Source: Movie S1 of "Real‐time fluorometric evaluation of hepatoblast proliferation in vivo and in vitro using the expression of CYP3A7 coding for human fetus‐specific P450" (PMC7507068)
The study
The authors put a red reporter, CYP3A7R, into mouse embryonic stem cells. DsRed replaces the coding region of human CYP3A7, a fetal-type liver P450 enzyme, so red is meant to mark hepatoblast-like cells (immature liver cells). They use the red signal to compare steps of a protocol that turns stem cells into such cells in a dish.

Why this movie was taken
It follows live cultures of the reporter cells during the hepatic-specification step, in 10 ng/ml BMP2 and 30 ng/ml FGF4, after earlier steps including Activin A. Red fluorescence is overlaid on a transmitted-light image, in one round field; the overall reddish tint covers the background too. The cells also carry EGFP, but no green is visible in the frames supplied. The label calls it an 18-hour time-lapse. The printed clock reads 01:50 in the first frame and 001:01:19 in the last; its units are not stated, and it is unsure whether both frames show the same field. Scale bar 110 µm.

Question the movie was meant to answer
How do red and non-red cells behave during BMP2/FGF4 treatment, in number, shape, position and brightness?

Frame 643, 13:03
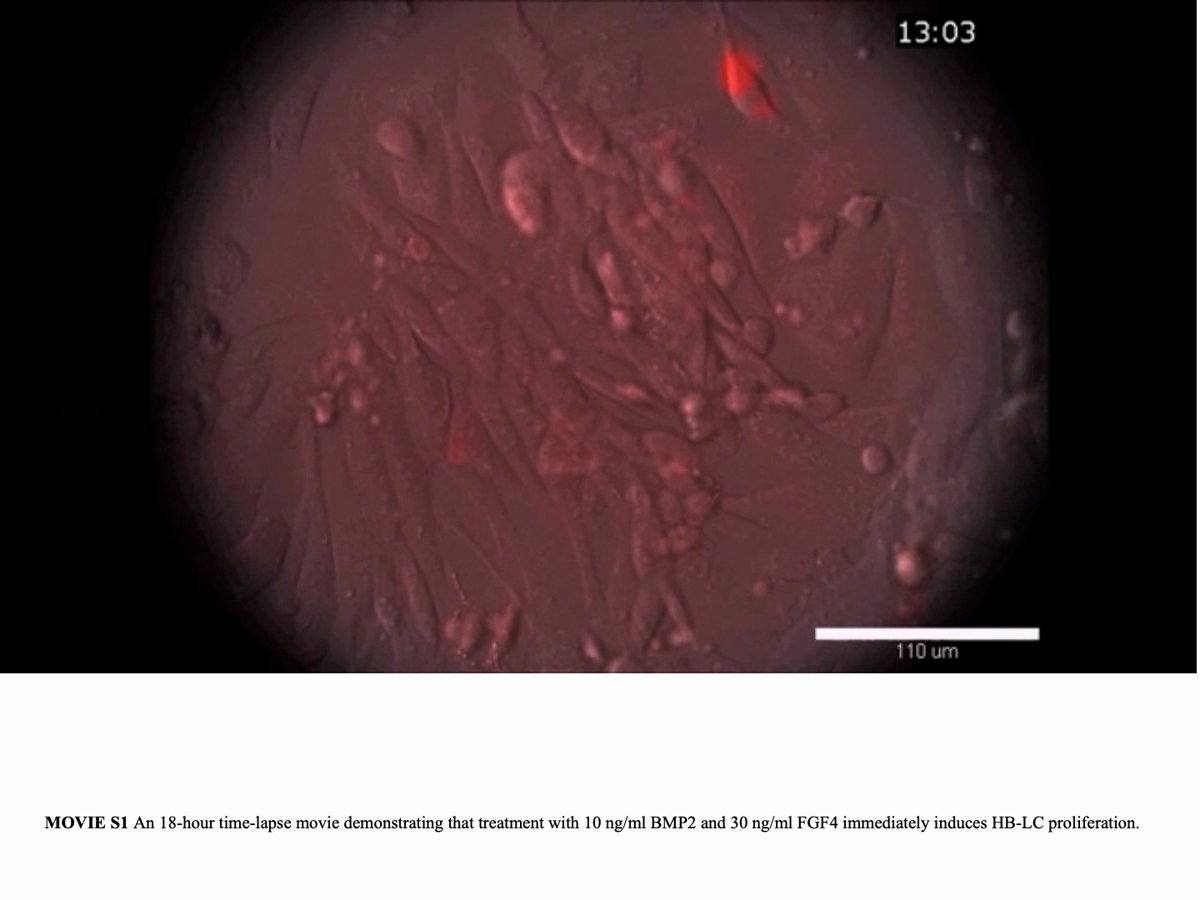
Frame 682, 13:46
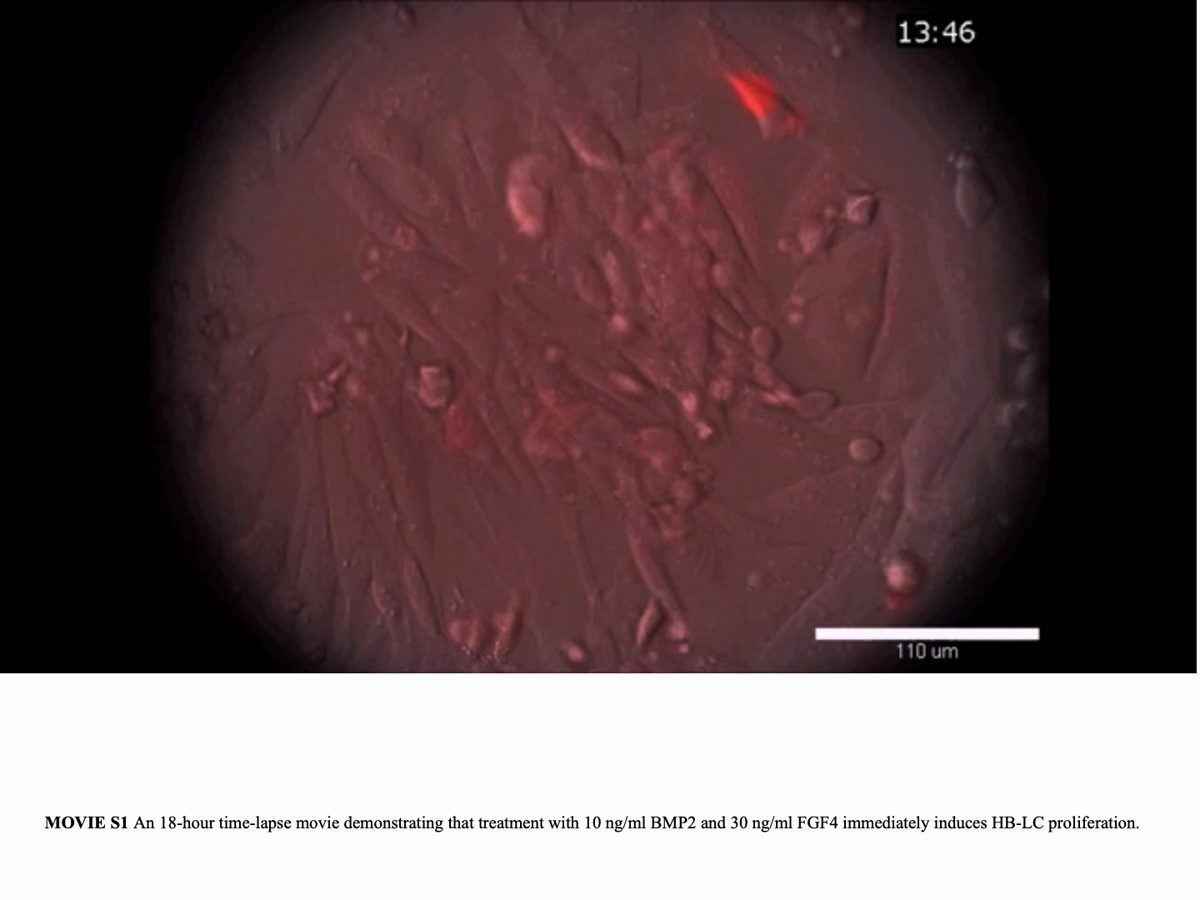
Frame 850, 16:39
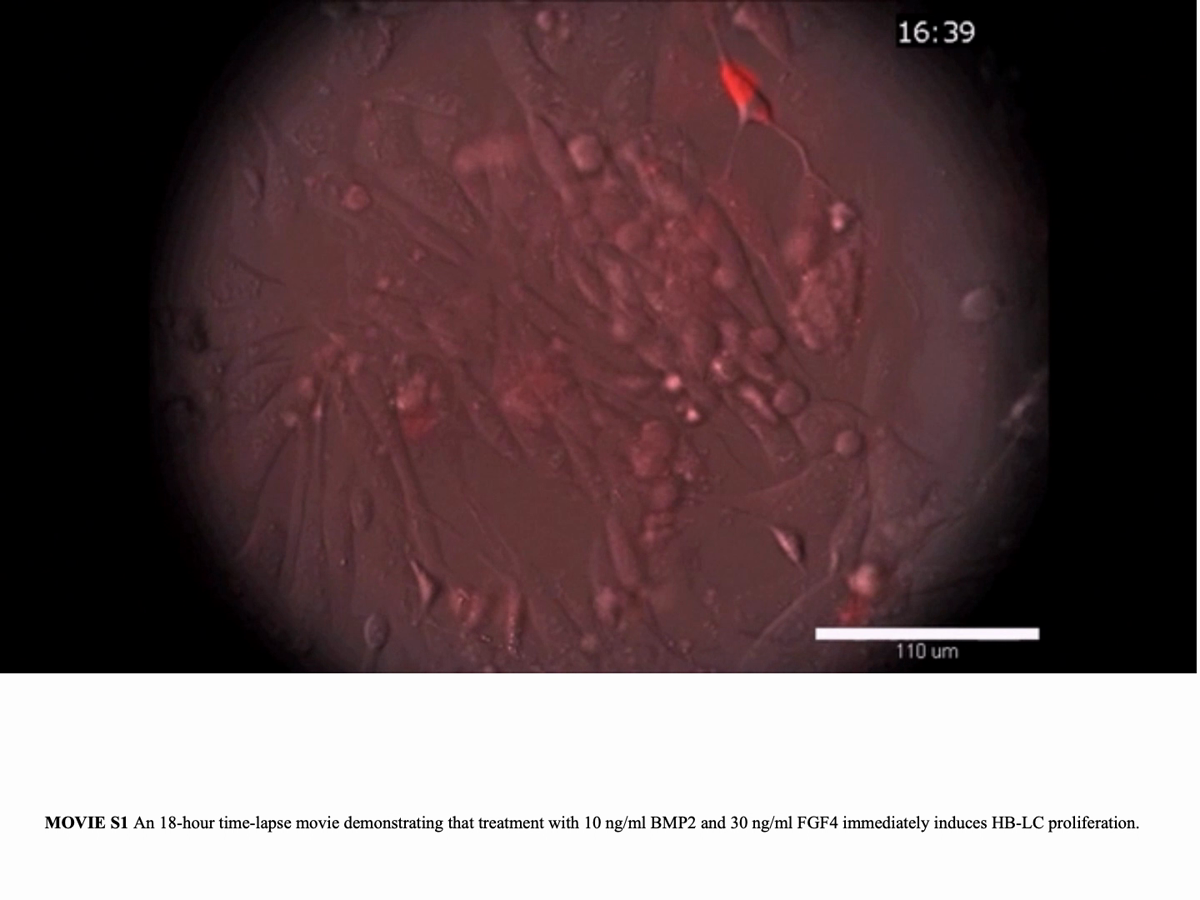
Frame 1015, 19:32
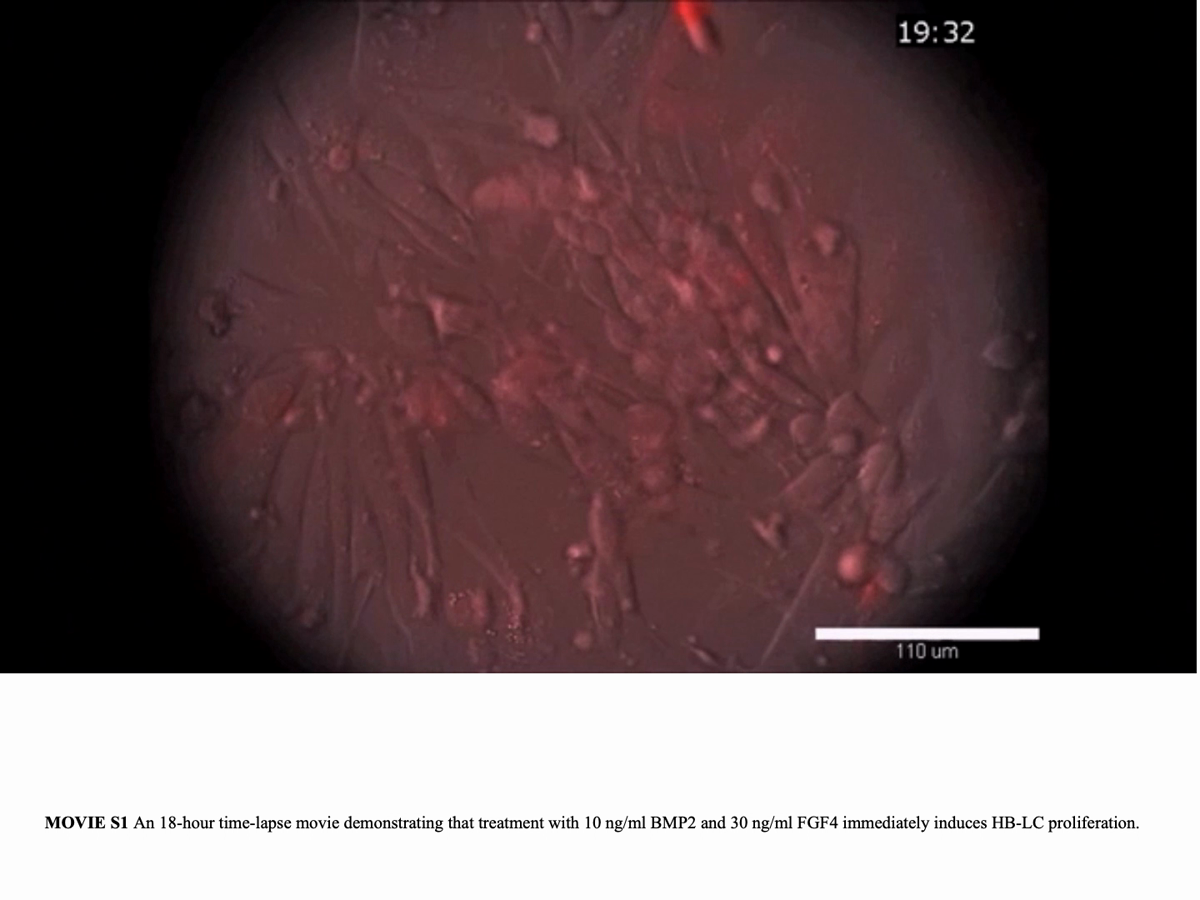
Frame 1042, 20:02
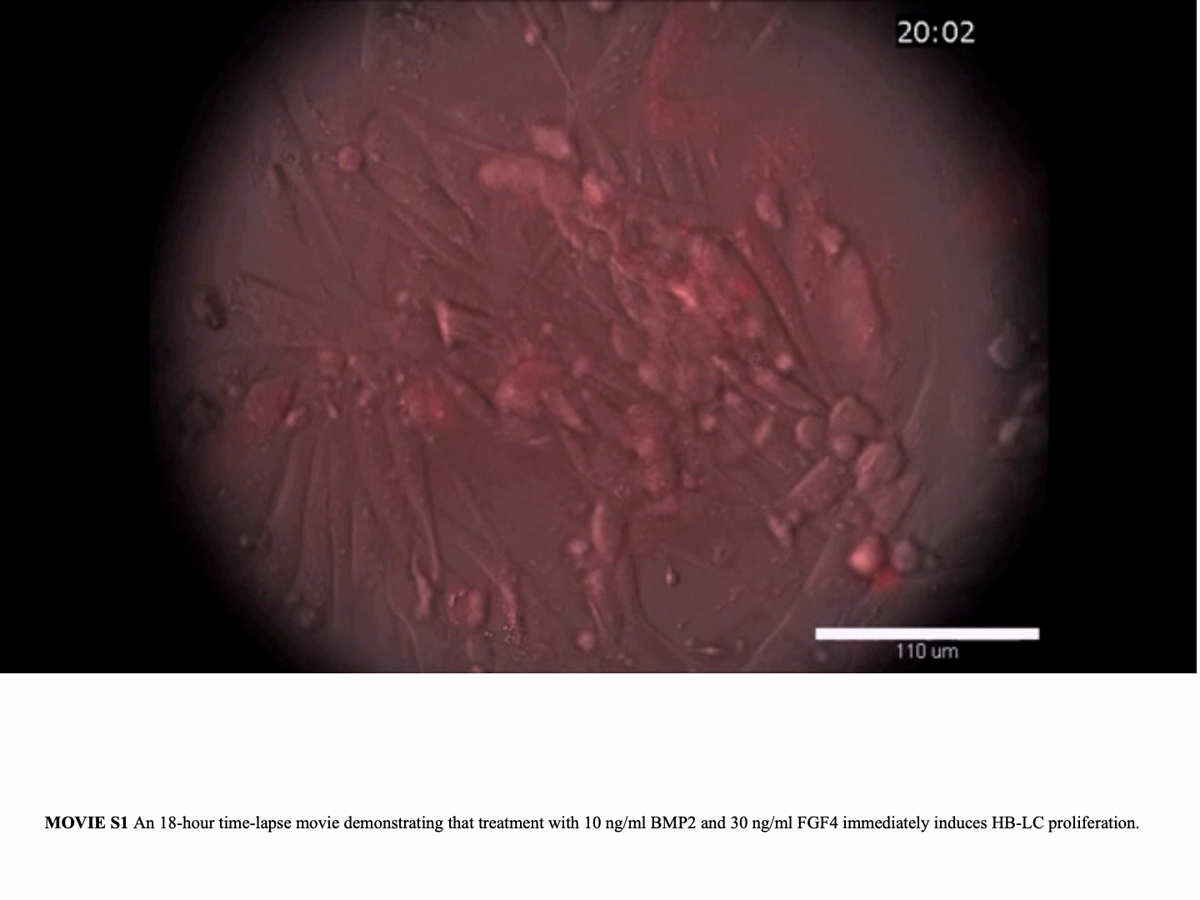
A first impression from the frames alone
The migrating DsRed cell appears tethered to a contracting neighbour; contraction, release and reversal follow one another. Seen: the DsRed cell moves inward until about 13:46. From about 13:54 to 15:14 the thin cell beyond the layer draws in to a granular mass. By 15:57-16:39 one long arm of the DsRed cell curves to the refractile body at that mass's tip. The arms fade by about 18:07, the mass re-spreads by 18:37-19:19, and the DsRed cell then leaves in the opposite direction. The notes describe each event but do not link them. Known: cells can transmit force through thin contacts, and contact can reverse migration (contact inhibition of locomotion). Inference: the two cells may be mechanically coupled, or the DsRed cell may be probing a dying body and then repelled. Contraction begins before the long arm is obvious, so coincidence remains possible.

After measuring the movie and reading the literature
Red cell's arm reaches an already shrunken neighbour
A red stem-cell-derived cell put a thin arm on a bright, probably dying cell beside a neighbour that had already shrunk, and later crawled away, but in this one movie two of three such arm episodes ended with the red cell moving the other way, so a pull-and-release link is not supported.

The proposal needs four tests. Force, membrane labelling and arm cutting cannot be run on this movie. The two that can, order of events and repetition, came out against it; a third, overlap in time, is undecided.

Seen: the thin neighbour contracts strongly. Traced area falls from about 10,900 to 4,800 px² between frames 676 and 739, while layer texture stays flat, so focus is not the cause. The red cell moves in until about 673, and its front hollows into two arms at about 691-700. The long arm's beaded tip meets the refractile body only at about 748-754, when contraction is essentially over. A faint edge already joins them by 691-700, so an early weak link remains possible.

A taut tether should move the body with the red cell. Step correlations are near zero; the test finds an injected coupling of one half but not one tenth. When the red cell leaves by 75 px the body moves 1.5 px. A strand stays behind and the last attachment seen is the other arm. Re-spreading is only to about 55% of the area at 676 and starts before departure. The line beyond the body has a forerunner at 601-667 and seems separate.

Repetition within the movie speaks against reversal by release. The same red cell shows three long-arm episodes toward this site, at about 112-190, 466-568 and 691-925. After two of three it moved inward; only after the third did it leave. On the other side, four abrupt shape changes occur at this site, and a long arm is present or appearing in three of four. Arms are visible about 40% of the time, so this overlap has a chance probability of about 0.2 and decides nothing. Two close onsets, at 466-469 and 691-694, could mean that contraction draws the arm out, rather than the reverse.

Inferred: a run of stressed or dying touching cells, beside an exploring cell whose arms come and go. The site began as a large round cell that blebbed at about 169-199. Death and kinship are unmarked.

The paper uses the movie only for proliferation; Fig 5H shows the red cell without comment. Tension-linked repulsion is known in fly hemocytes (PMC4398973), and long hepatoblast extensions with repulsive contacts in zebrafish (PMC5107609). What is left as new is one cell in one dish. Membrane and death labels, and arm cutting in fresh cultures, would settle it.

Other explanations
1. Mechanical tether with contraction, release and reversal (about 12%). For: the 3 of 4 overlap; two close onsets; a faint edge at 691-700. Against: contraction is over before the thick arm arrives; no body motion toward DsRed on average; reversal in only 1 of 3 episodes; no recoil. Weak coupling (0.25 or less) is not excluded; laser cutting and traction tests cannot be run here.
2. Contact repulsion from a dying or contracting cell (about 15%). For: DsRed's front hollows at about 691-700 beside the contracting sheet, retreats about 10 px by 751, later leaves. Against: it stays about 4 h more; 2 of 3 episodes end with inward movement.
3. Contraction draws out the arm: the retreating neighbours or veil expose or stretch an existing link, with no effect on direction (a variant of the best explanation; fits the two close onsets; untested).
4. Focus, drift or compression artefact (below 5% for the contraction). Layer texture and stage drift are steady, but compression blocks limit the faint lines.
5. The distal half of the arm is the veil cell's edge (about 30%): red content was not shown, as sampling lines did not hit a sharp ridge.

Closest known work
Nearest, opened: PMC4398973 (passages): colliding fly hemocytes couple actin networks, build tension, then recoil suddenly and repel, tested by laser cutting. Same proposed sequence; here no sudden recoil and no force test. PMC5107609 (opened, passages): zebrafish hepatoblasts make thin, sometimes branched extensions with long-distance contacts and EphrinB1/EphB3b repulsion. Same arm type and lineage, but in embryos. PMC5482063 (opened, passages): osteoclast contact repels osteoblasts; light-evoked retraction starts in about 2.5 min, far faster. PMC12528690 (opened, passages): apoptotic cells retract and leave substrate-bound fibres; resembles the fibres beside the shrinking body. PMC4761371, PMC6589087: search result only. Left as new: only that similar arms are seen in one mouse stem-cell-derived reporter cell in a dish; searches 22 and 34 found no such report.

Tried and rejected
My first reading, that two group members shrank with no arm near, was withdrawn after closer viewing: a long arm was appearing at 466-469, and its end lay close to the round cell at 508-544. Shared-motion test: no correlation, insensitive below about 0.25-0.5; its shifted null failed (nan). Template tracking of the body was unstable, so a brightness centroid was used; in 673-751 its 11.6 px shift away from DsRed is partly shape change. Frame-wide registration failed over long gaps. Red content of arms: flat, uninformative. Areas are single hand traces, uncertain at 676 and after 1000. Episode limits and arm-visible fraction are from sampled frames by eye.

